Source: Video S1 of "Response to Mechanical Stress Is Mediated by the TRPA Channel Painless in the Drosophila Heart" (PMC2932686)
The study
The authors film the heart of third-instar Drosophila larvae through the transparent cuticle and ask whether, and through which genes, the heart senses and responds to mechanical forces.

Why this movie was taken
It is part of the basic description of heart activity in control (wild-type) larvae. The larva is not anaesthetised; its ventral side is stuck to double-faced tape, so it can still contract its body-wall muscles but cannot advance. The cardiac tube, a single-layered tube running along the body, expresses membrane-bound GFP driven by the heart driver NP1029-Gal4; this marks cell membranes and outlines the tube, and is not a calcium or activity sensor. Single greyscale panel, posterior to the right. The movie has 300 frames; the frame interval, total duration and scale are not stated, and no clock or scale bar is visible in the frames supplied.

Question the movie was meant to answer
How does the cardiac tube behave over time in an awake, immobilised larva, and is there any relation between its beating and the movements of the body?

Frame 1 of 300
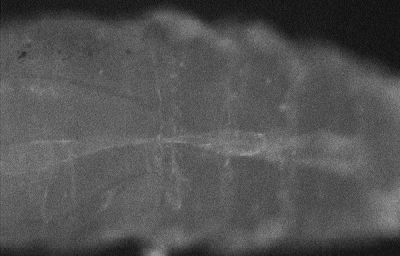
The larval cardiac tube is the pump of an open circulation: two rows of thin contractile cardiomyocytes enclose a lumen along the dorsal midline. Its posterior part, the heart proper, takes in haemolymph through valved ostia and drives it forward through the narrower aorta. From other work, the larval beat is myogenic, with pacemaking largely posterior, and alary muscles tether the tube to the body wall. That attachment, and the shared fluid-filled cavity, mean that every body-wall contraction can stretch, squeeze or displace the heart. Because this awake larva is taped down but can still contract its segments, the movie can ask whether beating changes when the body moves.

Here membrane GFP traces the cardiomyocyte walls as a continuous tube. The walls lie close together in mid-body and separate posteriorly around a lens-shaped stretch of lumen; the hindmost portion is blurred, probably because it lies deeper than the focal plane. The body wall is gently indented at segment borders, and thin transverse lines crossing the midline are probably cuticle or muscle folds there. A single frame cannot tell whether the narrow stretch is contracted or simply built that way, nor whether the heart is beating or the body-wall muscles are at rest.

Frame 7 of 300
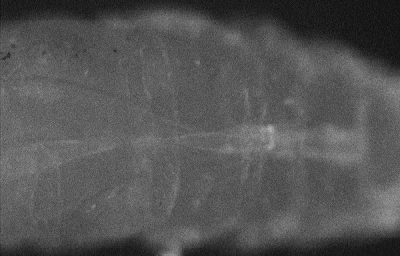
The body-wall muscles are at work: the mid-body segment re-lengthens by about a third, probably relaxing from a contraction already under way in frame 1. Cuticular marks ahead of it move forward and those behind it move backward, so the segment just behind is not yet released. The place where the wall's motion reverses shifts toward the tail, so the contraction is probably passing tailward; in other larvae such head-to-tail waves drive backward crawling (PMC4637366). Its start was not filmed. The bulges along one flank flatten, and bunched midline folds separate.

The cardiac tube changes with the wall that tethers it. Just in front of the lens-shaped lumen, the cardiomyocyte walls part gradually, so that stretch was not permanently narrow. This could be diastolic filling, or passive opening as alary muscles and haemolymph pressure load the tube. The lumen's rounded posterior end squares off into a strong transverse band, perhaps a valve or cell border turning into focus. The hindmost heart keeps a similar width. With no full narrowing-and-reopening cycle, whether the heart is beating or pausing remains open.

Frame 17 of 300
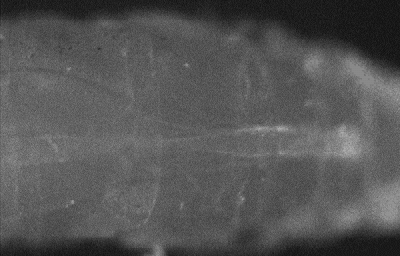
The wave of body-wall shortening reaches the tail as the wall in front of it relaxes. The mid-body segment goes on re-lengthening and the one behind it begins to, while the tail shortens. The hindmost segment boundary moves back toward a nearly fixed tail end, new flank bulges appear and the last stretch of heart bunches gradually into a compact patch. The tail muscles may be contracting, or the lengthening segments may be compressing the tail. Release in front with shortening behind strengthens the idea of a contraction passing tailward.

The heart is carried and stretched with the wall. Its transverse band moves back, mostly early in the interval, then fades as the side walls become two crisp, nearly parallel lines. Stretch probably straightens the tube, although tilting into focus could contribute. The band may be a cell border or valve leaving the focal plane. The lumen only widens slowly, and frame by frame no narrowing-and-reopening cycle appears. The heart therefore stays open, as in diastole; a pause is likely, but its usual pace has not yet been seen.

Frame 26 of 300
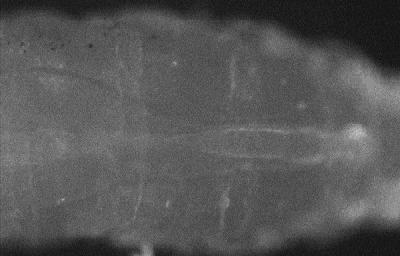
Relaxation of the body wall now reaches the segment in front of the tail, which lengthens by about a fifth, while mid-body is drawn forward. After a nearly still start, the segment borders ahead move steadily forward as the hind end of the heart creeps back; segments nearer mid-body shorten slightly. Each region has re-extended after the one in front of it, which fits a contraction that passed tailward and is now leaving the tail. The forward slide of the wall ahead is probably recoil, or renewed pull from more anterior segments.

The heart unfolds with the tail that holds it. Its bunched end first lights up on both sides, then opens, leaving one bright spot, while the cardiomyocyte walls become traceable further back. The hind lumen widens modestly, so lengthening is not simply thinning the tube; filling or outward pull from alary muscles are possible, though changing focus may exaggerate it. The transverse band is lost. Again no frame shows the walls narrowing and reopening, so the heart has stayed open through the whole body movement so far.

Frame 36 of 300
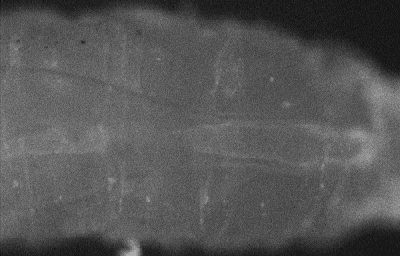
The heart beats: this is the first clear narrowing-and-reopening cycle, so any earlier pause has ended while the body wall is still moving. The cardiomyocyte walls begin to draw in, close sharply on the front part of the hind lumen by frame 33, to less than half their relaxed separation, then spring apart to full width by frame 36. Nearby cuticular marks only drift forward and faint outer lines stay beside the narrowed tube, so this is probably myocardial systole rather than body compression or a focus shift. The hind end begins to gather about a frame earlier, which would suit contraction travelling forward, though one beat cannot establish it. Recoil, probably helped by alary-muscle tension, would refill the tube.

The tail is now re-extending too, the last region to do so, which completes a body-wall contraction that passed tailward. The hind segments slide forward almost together and press mid-body marks closer, by recoil or by renewed pull from in front. The first beat thus comes as the tail is released; one beat cannot show whether that stretch triggered it. Further forward, the tube's outline sharpens, through filling or focus.

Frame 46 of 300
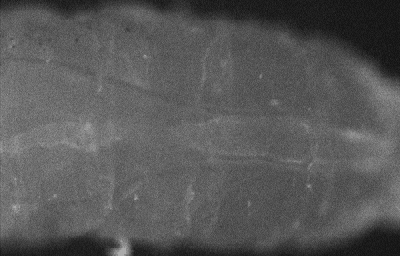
The heart is now beating repeatedly: two more full systole-diastole cycles occur, with narrow states near frames 38 and 43 and open states near 41 and 46. With the earlier narrowing near 33, beats fall about five frames apart, as expected of a steady pacemaker.

Each time, the hindmost patch gathers into one bright spot, then splits and spreads by the next sampled frame while the cardiomyocyte walls ahead are still close together. Posterior relaxation therefore leads, supporting a forward-travelling contraction, though its onset is unresolved. Just ahead of this patch, a short stretch still bulges at peak narrowing, perhaps holding blood or contracting less. Faint outer lines stay near the relaxed width, probably surrounding pericardial tissue.

The body wall keeps pulling the hind segments forward almost as a block, with less movement further forward and the tail stretching. Several beats per body movement argue against one stretch-triggered beat per wave, though stretch could still modulate the rhythm.

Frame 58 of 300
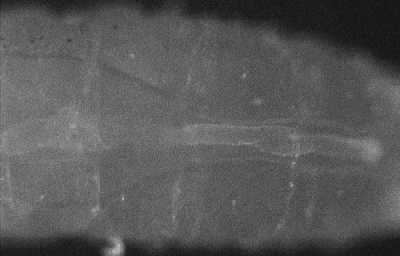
The heart keeps its rhythm while the body wall goes on stretching it. Narrow states fall near frames 48, 53 (bracketed by partial closure at 52 and full closure of the forward stretch at 54) and 58, continuing the five-frame spacing. A regular myogenic pacemaker would do this. Constant spacing despite changing stretch weakens the idea that wall tension sets each beat, although finer modulation would be missed.

Frame 52 catches systole building: the hindmost heart has begun to gather while the cardiomyocyte walls ahead are only partly drawn in. By 54 the forward walls are nearly shut and the hind end is already spreading. Together these support forward-travelling contraction, which would push haemolymph toward the aorta.

Meanwhile, the hind segments move forward as a block and mid-body follows less far. The heart's gathered end stays nearly fixed between the narrow states at 48 and 58, so the hindmost heart lengthens with the tail.

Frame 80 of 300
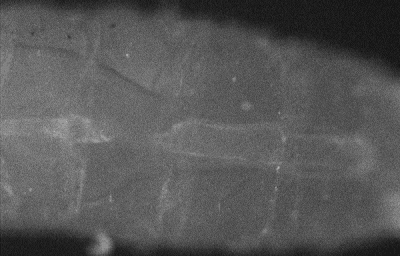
The heart's two ends are working in alternation: the hind heart ejects while the mid-body tube swells, then refills as that forward stretch narrows. With the hind walls drawn together (frames 58 and 73), the forward tube is broad and faint; with the hind lumen open (65 and 80), its walls come together and brighten. A contraction travelling forward, lagging by about half a beat, would do this. Passive filling and elastic emptying remain possible. The sharpening that I put down to filling or focus at frame 36 was therefore probably this stretch narrowing. A tapered, bright-edged structure behind it may be valve or ostial cells.

No hind beat is skipped: the hindmost heart gathers near frames 58, 63, 67, 72 and 77, about 4.7 frames apart, slightly quicker than the roughly five frames seen before.

The body wall meanwhile slides forward almost as a block, with little shortening between borders. The heart's end follows less, so the hindmost heart is stretched further while the beat quickens a little. That could be a small effect of stretch on the pacemaker, but two slow trends running together cannot show it.

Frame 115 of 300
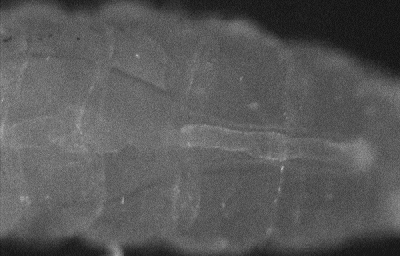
The body wall has reversed its forward slide and is shortening, yet the heart keeps beating regularly. After a last small forward shift of the hind segments, segment borders move back toward the nearly fixed tail, the more anterior ones furthest. The segments between them therefore shorten, and flank bulges reappear from about frame 97. Longitudinal body-wall muscles are probably contracting in these segments, perhaps starting another wave, though push from segments ahead is possible. The hindmost heart loses some of its earlier stretch.

The hind heart gathers and narrows at 86, has spread at its end while the walls ahead are still close at 92 and 97, is open by 103, gathers by 109 and narrows again at 115. Six beats over that span would fit, about 4.8 frames each, close to the earlier rhythm, although sampling leaves intervening beats unseen. The mid-body tube again broadens when the hind heart narrows. So both lengthening and shortening of the wall leave the rhythm without obvious disturbance.

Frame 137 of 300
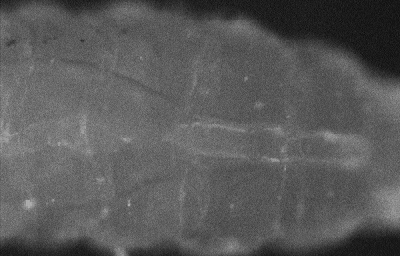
The larva's body-wall muscles now probably shorten the tail while the heart keeps beating. Cuticular marks ahead of the last clear segment border ease backward almost as a block, so the shortening there has largely ended. Behind that border the tail moves forward, mostly after frame 122, and its flank fold deepens. No wave of shortening travels along the segments here; the tail may simply be contracting in place, although compression from the segments settling back could contribute.

The hind heart gathers at 119, opens at 122, is closing its forward walls while its end has already spread at 126, gathers again at 130, and is open at 133 and 137, with another systole near 134 between those last two. Beats are about five frames apart. The hindmost heart is shorter at 133 than at 122, both open, so the wall's load changed without obviously changing the rhythm. Even shortened, its end still spreads into a loop after each systole, so this degree of crowding alone does not keep the hind heart closed.

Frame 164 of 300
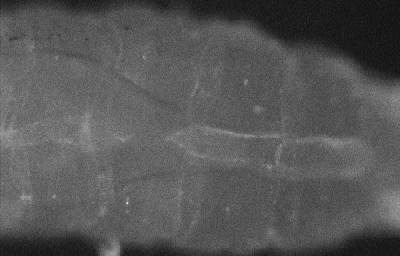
The heart keeps beating without a skipped beat while the tail is held short. Its hind end gathers near frames 139, 145, 150, 155 and 160, and each time the cardiomyocyte walls ahead draw in about a frame later to roughly half their open separation. The modest narrowing at 146 and 151 is therefore systole in the forward stretch after the end has already respread. Beats come about 5.2 frames apart, a little slower than the 4.7 or so seen while the tail was stretched (frames 53–105). Tail length may tune the pacemaker slightly, but other slow influences could do the same.

The fully open forward lumen is not wider at 164 than at 138; it is slightly narrower after 160. As the walls also shift sideways between 159 and 164, slight rolling or a changed pull from the alary muscles could explain this. The mid-body tube still narrows whenever the hind lumen opens.

The body wall drifts slightly backward until about 155. After 159 its hind segments move forward and flank folds smooth out, with mid-body following less. They start almost together, so this looks like a small release of the tail rather than a travelling wave.

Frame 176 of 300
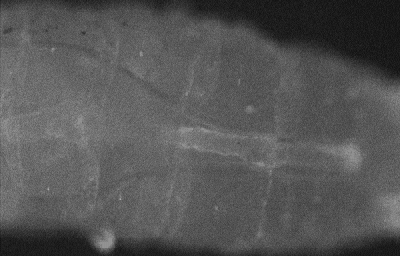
The heart is beating at its familiar pace, while the body wall slowly stretches its hind end. Its hindmost part gathers at 166, is gathering again at 170 and gathers once more at 176, with full openings at 168 and 174: about five frames per beat, marginally quicker than in the preceding stretch when the tail was short.

At 172 the hind end has already spread while the cardiomyocyte walls ahead are drawn together, again supporting contraction travelling forward. The mid-body tube narrows and brightens when the hind heart is open, and broadens when it gathers, so haemolymph is probably handed forward between them.

The hind segments slide forward steadily and flank folds flatten, probably continuing the slow body-wall movement begun after 159. The open heart's end stays nearly fixed as the segment border ahead advances, so this hindmost stretch lengthens without a large change in rhythm.

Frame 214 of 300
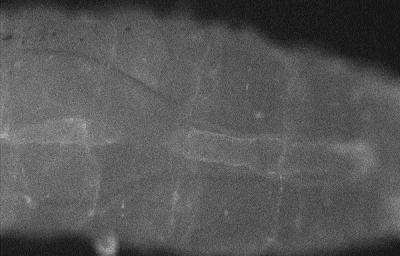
The heart keeps its pace as the body wall reverses gently beneath it. The hind end is gathered at 176 and 201, is just gathering at 195 and 214 while the cardiomyocyte walls ahead are still apart, and is fully open at 189 and 208. At 182 it has respread while those walls are drawn together. A cycle slightly under five frames, with eight beats by 214–216, fits all these phases, though sparse sampling could hide an irregular beat.

Hind segments stop sliding forward by about 182, then drift back towards the nearly fixed tail, more than mid-body marks do. The mid-body wall therefore lengthens, probably as its longitudinal muscles relax, and the tail shortens slightly. The heart's gathered end lies further back at 201 than at 176, so the tube is carried along without obvious rhythm change.

The mid-body tube is narrow when the hind heart opens at 208, continuing their alternation. Its crisp walls at 214 may partly reflect slight body rolling.

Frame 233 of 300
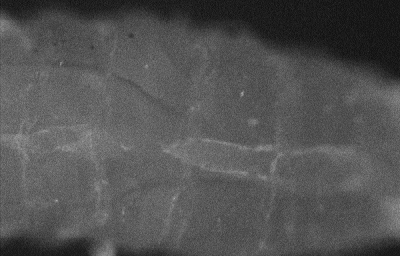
The body wall is now shortening through mid-body, yet the heart keeps its pace. Hind segments creep forward throughout, while more anterior borders move backward, mostly after 227, and a bulge appears on the flank there. Longitudinal muscles in these converging segments are probably contracting; the forward drift of the hind segments stretches the tail again, undoing the slight shortening I described.

The hind heart is just gathering at 214, gathered at 220 and 230, and open at 217, 223, 227 and 233. Beats about five frames apart fit, with one unseen systole near 225, so this change of load again has no obvious effect on rhythm.

Whenever the hind lumen is open, its front end tapers to a point; as the hind end gathers, it becomes blunt. This would suit a valve closing during filling and opening for ejection, although narrowing of the tube ahead could produce the same taper. A transverse band reappears across the open heart at 233, perhaps a cell border or valve returning to focus.

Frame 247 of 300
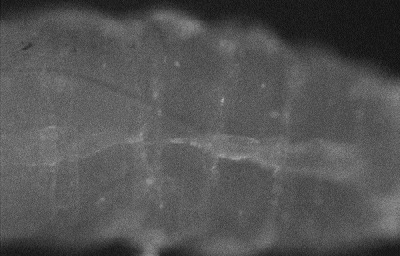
The body wall contracts more strongly, and the heart may be missing its beat for the first time since frame 33. Mid-body segment borders are pulled backward, faster after about 240, while the last clear border barely moves. The hind segments between them shorten and their flanks bulge, so their longitudinal muscles are probably contracting. Marks further forward stop or move forward late on, lengthening the wall there. Shortening is therefore shifting tailward, in the same direction as in the opening frames.

The hind heart gathers at 234–235 and 240, so this last interval, about five and a half frames, is slightly longer than the 4.8 before it. The stretch near the end closes and reopens around 241, but the walls further forward draw in only weakly. At 242, 245 and 247 the end stays spread, and no frame shows gathering near 245, where the next beat was due. Ahead of its tapered, apparently closed front, the mid-body tube stays broad too, instead of narrowing as the hind lumen opens. Both parts relaxed at once suggests a diastolic pause, perhaps a response to mechanical load.

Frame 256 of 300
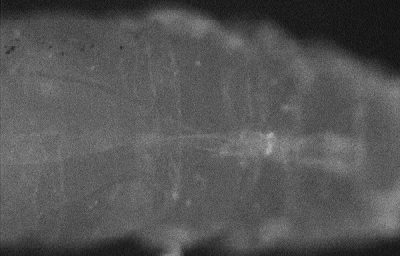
The heart has almost certainly paused while the body wall contracts. After gathering at frame 240, its hind end stays spread and the lumen ahead open in every sampled frame. At 249–251, no beat passes through, though a usual cycle lasts about five frames. About three beats are missing, so an off-phase beat is no longer a good explanation. The mid-body tube also stays broad, so the whole visible heart is probably in diastole.

Two segment borders are pulled further backward while the next moves much less, so the segment between them and the tail shortens; further forward, marks move forward and the wall lengthens. Contraction is still shifting backward.

As the heart is compressed lengthwise, a strong transverse band, probably a valve or cell border, appears by 255 at the rear of the lens-shaped lumen. It resembles the band at frame 7, so the beatless opening frames were probably a similar pause. Mechanical load could trigger both, but shared nervous or hormonal input could too.

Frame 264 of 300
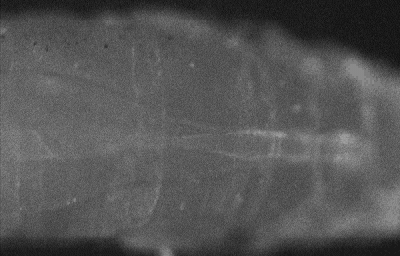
The heart stays paused while the body-wall contraction reaches the tail. In closely spaced frames the cardiomyocyte walls never close, so about four beats have now been missed since frame 240. The segments that shortened earlier are re-extending: mid-body borders move steadily forward and the next borders backward, so these muscles are probably relaxing. The tail shortens and its flank bulges. This repeats frames 7–17, so that earlier contraction was probably the same kind of tailward wave.

The heart is stretched ahead and compressed behind. Its transverse band moves back and resolves into two thin lines spanning the lumen, probably apposed cell borders or valve cells, as the side walls straighten. The hindmost walls bunch gradually into two patches, which favours mechanical crowding over systole here and at frame 17, though a beat just beginning cannot be excluded.

Because the pause outlasts compression of the lens-shaped part, local shortening alone does not explain it; changing load or nervous input still could.

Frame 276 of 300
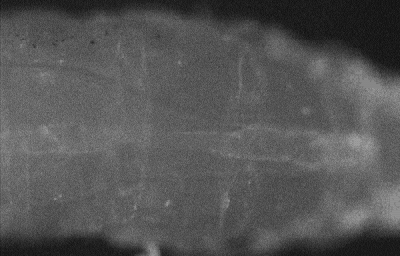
The heart is still paused as the body-wall contraction leaves the tail. The hindmost walls stay bunched from 264 to about 272 while the cardiomyocyte walls ahead never close; a beat gathers and spreads within a frame or two, so this is crowding by the shortened tail. That excludes the starting beat I left open at 264 and makes a systolic share at frame 17 less likely. About seven beats have been missed since 240.

The segment in front of the tail lengthens until about 270, as mid-body marks move forward. The tail then re-lengthens, its muscles probably relaxing: the heart's end creeps back and unfolds, and the lumen ahead widens slightly until 275, through filling or outward pull. At 276 the walls near the hind end draw in a little while those further forward stay apart, so the first new systole is probably just starting at the back. The transverse lines fade as the wall stretches or tilts.

This closely repeats frames 17–26, so the opening was probably the same wave-linked pause; there, beating became visible only after the tail unfolded. Load and nervous input both remain possible causes.

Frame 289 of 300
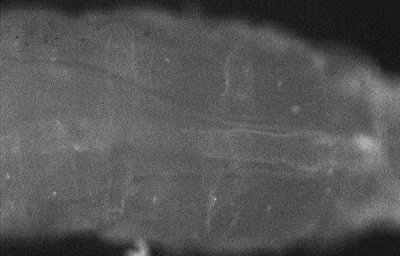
The heart has restarted after roughly 37 frames without a beat, just as the body wall releases and stretches the tail. The hind end leads at 277, and the cardiomyocyte walls ahead draw together by 278 only partly, to about 60% of their open separation. They part by 280, draw in more tightly at 284–285, to less than half, and reopen by 287. The order again suits a forward-travelling contraction. These first two beats lie seven frames apart and no frame between them shows another, and the next begins to gather at 289, about six frames on. The pacemaker therefore restarts slowly, its first contraction weak, and then picks up.

Tail muscles are probably relaxing: hind segments move forward almost as a block, mid-body cuticle moves somewhat less, the heart's end creeps back and flank folds flatten by 289. This repeats frames 26–36, so pause and recovery have twice accompanied the same body-wall sequence. Restart during re-extension suits relief of compression or stretch activating the myocardium, but nervous or hormonal signals linked to movement could produce the same order.

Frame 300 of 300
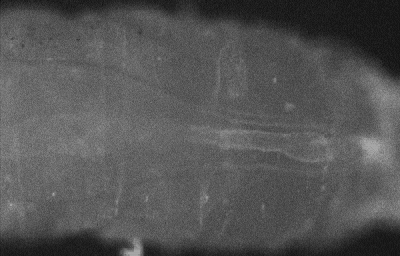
The heart has regained its usual rhythm as the body wall finishes releasing. Its hind end is gathered near 290, 295 and 300, and the lumen is fully open at 293 and 298. The gap between beats has shortened step by step since the restart, from about seven frames to six and then five, and each systole again closes the forward walls to about half their open separation. The pacemaker thus recovers over two or three beats and shows no lasting change. At 291 and 296 the hind end is already spreading while the cardiomyocyte walls ahead remain close, again suiting forward-travelling contraction. Alternation has returned too: the mid-body tube is sharper when the hind heart opens and faint when it gathers.

The hind segments still move forward, but more slowly after about 295. The gathered end of the heart moves slightly back, so its hindmost part stays stretched.

Across the movie, gentle stretching or shortening changed the beat by little more than a tenth and never stopped it, whereas the strong body-wall contraction coincided with a clear pause, with a probable earlier one at the start. That links beating to movement, but cannot separate mechanical sensing from nervous or hormonal input.

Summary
The larval heart is a tethered, valved tube. Cardiomyocytes contract and recoil, while attachments and shared haemolymph couple the tube to the body wall. At the start (frames 1–30) a body-wall contraction passes tailward: mid-body re-extends, the tail shortens and then re-lengthens, and the heart stays open without a beat. From frame 33 to 240 the hind heart beats without missing once, about every 4.9 frames. Its hind end leads and the walls ahead follow within about a frame (for example 54, 172), so contraction travels forward. The mid-body tube broadens as the hind heart narrows, and narrows as it refills. Slow stretching and modest shortening (46–233) change the pace only slightly, from about 4.7 frames per beat when the tail is long (53–105) to 5.2 when it is short (134–167). From about 240 stronger shortening moves tailward and reaches the tail by 264. The last beat, at 240, comes slightly late; the heart then stays open for about 37 frames, some seven missed beats. It restarts at 277 as the tail re-extends, weakly at first, and the beat interval shortens from seven to six to five frames by 295.

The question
The heart beats regularly but not continuously: it stops relaxed, in diastole, during a strong body-wall contraction and restarts as the wall releases. Frames 240–277 show this best. Frames 1–33 show a nearly identical body-wall sequence with beating absent until late, so the association probably occurs twice, although the first onset was not filmed. Gentle movement never stopped the beat. Two episodes in one larva cannot establish cause. Companion films from the same study help: an anaesthetised larva beats throughout without a pause, another wild-type larva also stops open during general contraction and resumes with shortening intervals, and a larva with painless knocked down in the cardiac tube keeps beating through its contraction. Together they suggest that the pause depends on movement and on a channel acting in the heart itself, although each film shows one animal. Without a frame interval, rate and pause length in seconds remain unknown.

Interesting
1. The pause outlasts compression of the lens-shaped heart and ends as the tail unfolds, with the hind end contracting first (264–278). Posterior stretch could release or re-excite a pacemaker there; nervous or hormonal input could do the same. The timing is secure, the cause uncertain. Stretching or compressing the tail locally in denervated larvae, with and without cardiac painless and with calcium imaging of the heart, would test it.

2. The hind and mid-body tube alternate, and the front of the hind lumen tapers when open (164) but blunts during gathering (300). In other work, one pair of valve cells between heart and aorta seals in diastole and opens in systole (PMC13156796), which fits. I am confident of the alternation, moderately so that this taper is the valve. Fast imaging of tracer particles and labelled valve cells would show flow and closure.

3. Shortening shifts tailward in both episodes (1–30 and 230–270), as in backward crawling (PMC4637366), so the pause could belong to one motor programme. The direction is fairly secure; the link to the programme, rather than to load, is tentative. Optogenetically evoking forward and backward waves, and comparing pauses, would test it.

